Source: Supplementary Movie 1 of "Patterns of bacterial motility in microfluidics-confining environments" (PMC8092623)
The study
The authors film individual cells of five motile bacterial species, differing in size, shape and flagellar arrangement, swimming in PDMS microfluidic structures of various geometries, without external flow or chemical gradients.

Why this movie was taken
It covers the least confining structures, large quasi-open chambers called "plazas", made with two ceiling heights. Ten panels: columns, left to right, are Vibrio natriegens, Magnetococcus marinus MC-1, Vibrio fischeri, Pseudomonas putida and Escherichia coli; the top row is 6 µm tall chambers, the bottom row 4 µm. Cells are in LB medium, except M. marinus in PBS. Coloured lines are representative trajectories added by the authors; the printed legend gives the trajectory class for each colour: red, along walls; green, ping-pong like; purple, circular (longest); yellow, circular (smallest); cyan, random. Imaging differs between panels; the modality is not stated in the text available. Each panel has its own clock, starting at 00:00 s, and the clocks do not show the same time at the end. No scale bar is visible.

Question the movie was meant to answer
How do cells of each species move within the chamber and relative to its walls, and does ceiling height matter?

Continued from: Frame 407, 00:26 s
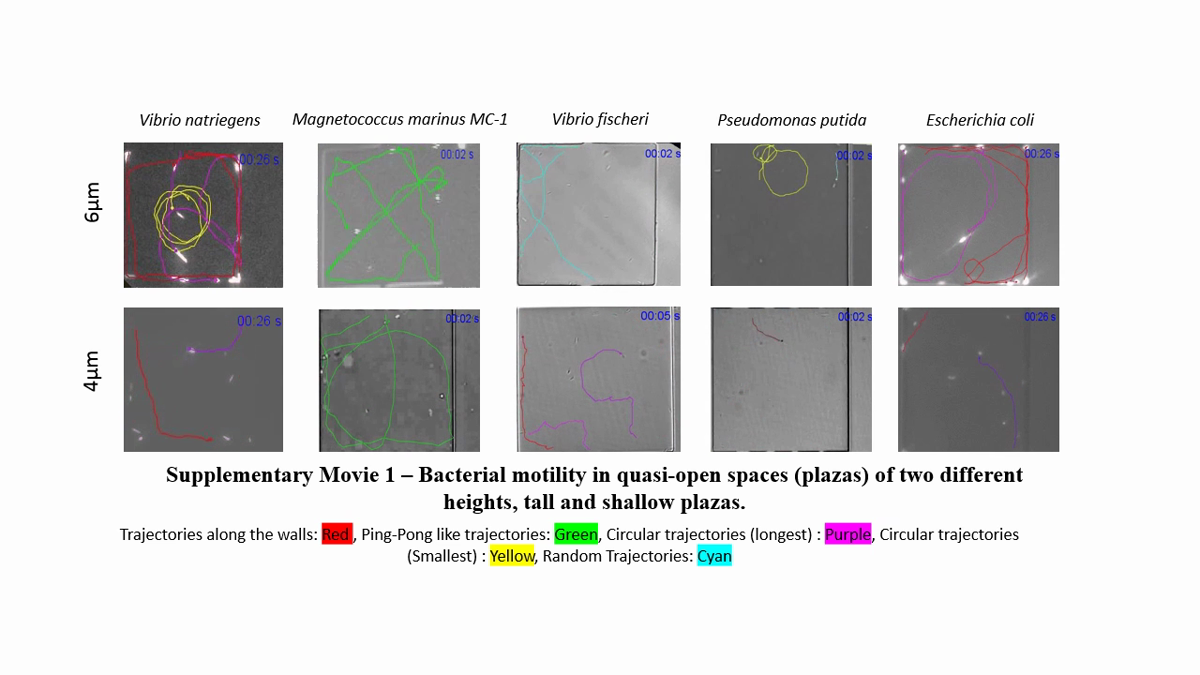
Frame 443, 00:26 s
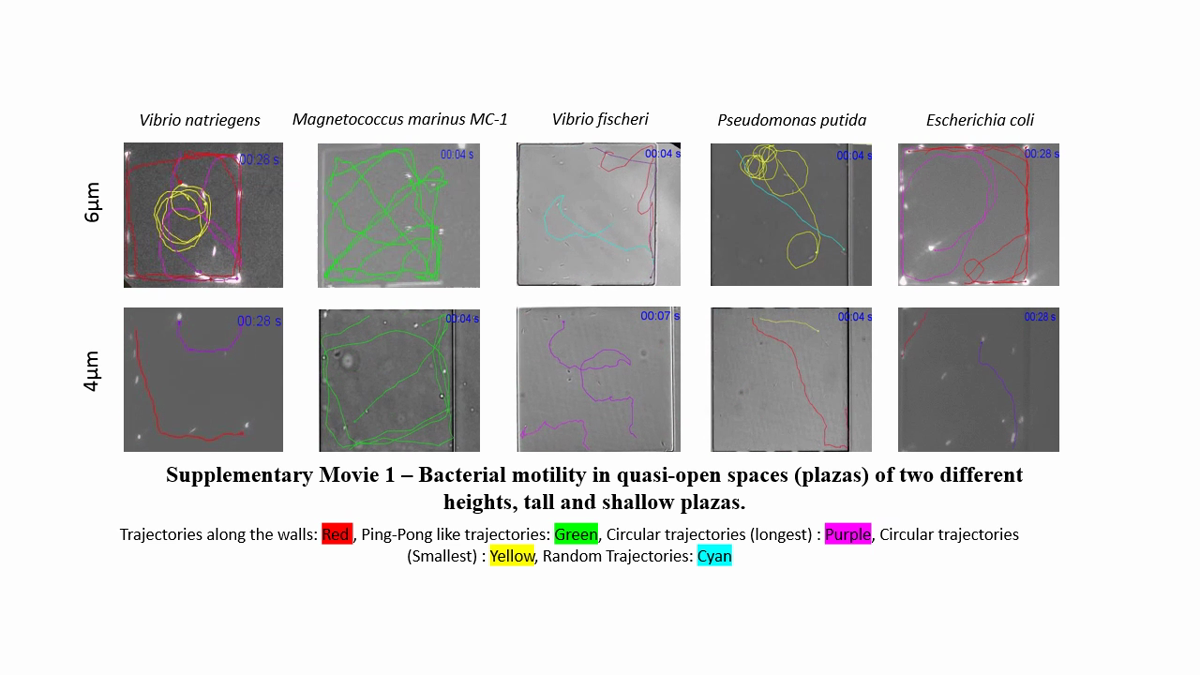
*V. natriegens* curls more tightly at both heights. In the tall chamber, the free cell runs through a small loop, roughly two thirds the width of its earlier laps, without changing turning sense. It has probably settled closer to the floor or ceiling. The cell that left the top wall slows, pivots and begins to turn in that same sense above the circle. In the shallow chamber, the circular-labelled cell stops crossing sideways and climbs to the top wall, completing a half-turn and strengthening its label. It turns in the opposite sense to the tall-chamber cells, as expected if they swim beside opposite horizontal surfaces, though viewing side or swimming direction could also differ. The shallow wall-follower runs on nearly to the corner.

One tall-chamber *E. coli*, which earlier climbed the side wall, sweeps back toward that wall and nearly closes a chamber-wide clockwise loop. The shallow one climbs on, now bending slightly the other way after its sharp turn, so its circular label rests on two different bends.

The replayed *P. putida* again shows one cell tightening from a wide circle to small loops at the top of the tall chamber, while a second is picked up beside those loops, sweeps down and circles lower. So one cell's curvature can change, though why is unclear.

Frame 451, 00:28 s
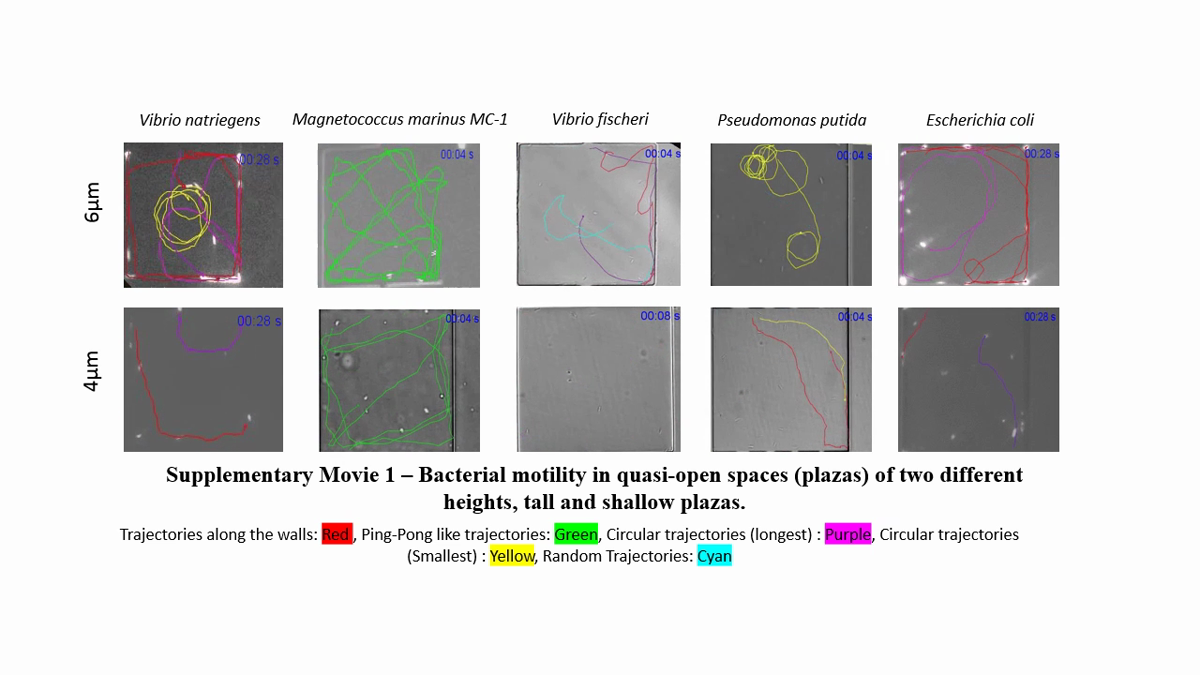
Near its corner, the shallow-chamber *V. natriegens* wall-follower now turns upward from the bottom wall. The adjoining wall probably reorients the rod while thrust continues, though surface torque or a small tilt could start the turn. The tall-chamber *V. natriegens* and both *E. coli* populations scarcely advance.

*M. marinus*, in footage that repeats its first pass, swims far faster than these: in the shallow chamber, a cell without a drawn track comes off the top wall near a corner and runs almost straight across the interior to the lower part of the chamber. Straight crossings are therefore not confined to the authors' selected tracks, even under the lower ceiling.

The replayed *P. putida* retraces its lower circle when tall, so torque there stays fairly steady. When shallow, another cell bends from the top region to the side wall and descends it. Tall-chamber *V. fischeri* sweeps from near a lower corner back into the interior, a gentle release from the wall. Its shallow-chamber tracks vanish as that recording ends, which marks the end of plotting, not proof that motility stopped.

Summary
These bacteria swim by rotating flagella, and what happens next depends on which surface they meet. Side walls turn cells parallel and guide them. Near floor or ceiling, counter-rotation of body and flagella probably bends their paths into circles. *M. marinus*, *V. fischeri* and *P. putida* cover roughly one chamber width per second or more; *V. natriegens* and *E. coli* about a fifth of one. *M. marinus* rebounds from walls or slides along them. By 5 s, *V. natriegens*, *V. fischeri* and *P. putida* show wall-following. From 5 to 11 s, one tall-chamber *V. natriegens* circles in the interior, about 8 s per lap, while another leaves a wall and loops back; by 20 s a third has followed the whole perimeter. *P. putida* retraces small circles in the tall chamber and, by 7 to 9 s on its own clock, loops tightly in the shallow one. *E. coli* follows walls and makes broad arcs, and one draws a small loop off the tall chamber's bottom wall at 19 to 23 s. Capture is reversible throughout. *M. marinus*, *P. putida* and *V. fischeri* supply only about 7 to 9 s of recording, which then replays.

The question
The movie answers this partly. Movement is clear: *M. marinus* mainly ping-pongs (5 s). *V. natriegens* follows walls for long stretches but also circles (11, 22 and 28 s), and *E. coli* combines wall runs with wide arcs (16 to 28 s). *V. fischeri* mixes wall-following with irregular interior paths (5 s), while *P. putida* circles tightly, sometimes crosses straight, and occasionally follows walls (5 to 9 s).

Ceiling height is not resolved. Wall-following in *V. natriegens* and looping in *P. putida* occur at both heights, so 4 µm does not abolish either. With few, author-selected tracks, unknown depth, no scale bar and much repeated footage, I cannot tell whether their frequency, radius or speed changes.

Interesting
1. Cells of one species turn in opposite senses: *P. putida* within the shallow chamber (7 to 9 s on its clock), *E. coli* within the tall one (broad clockwise arcs, one small counterclockwise loop, 19 to 23 s), and *V. natriegens* between chambers (26 to 28 s). They may be swimming beside floor and ceiling respectively, or in opposite modes: near one coverslip, pushing *P. putida* curve right and pulling ones left (PMC5711944), and *E. coli* turns clockwise seen from the liquid side (PMC13078776). I am confident of the senses but unsure of the cause, with few cells. Tracking in three dimensions with labelled flagella would separate these.

2. Curvature changes within one cell without a change of sense: a tall-chamber *P. putida* goes from a wide circle to loops about half as wide after reaching the top wall (1 to 3 s), and the free *V. natriegens* tightens to about two thirds of its lap width (26 to 28 s). Cells may change surface distance or, in *P. putida*, flagellar mode. The changes are fairly clear; the mechanism is a guess. Depth-resolved imaging with flagellar labelling would test it.

3. Near-spherical *M. marinus* slides along walls and rounds corners despite its ping-pong label, and tracks crowd the tall chamber's corners (5 s). In other work this strain swims with one bundle pushing and one pulling and can reorient within 5 ms (PMC7010408), which could allow either sliding or a sharp rebound. Sliding is clear; corner trapping is tentative. Measuring contact time against approach angle and flagellar orientation, with ambient magnetic fields cancelled, would test this.

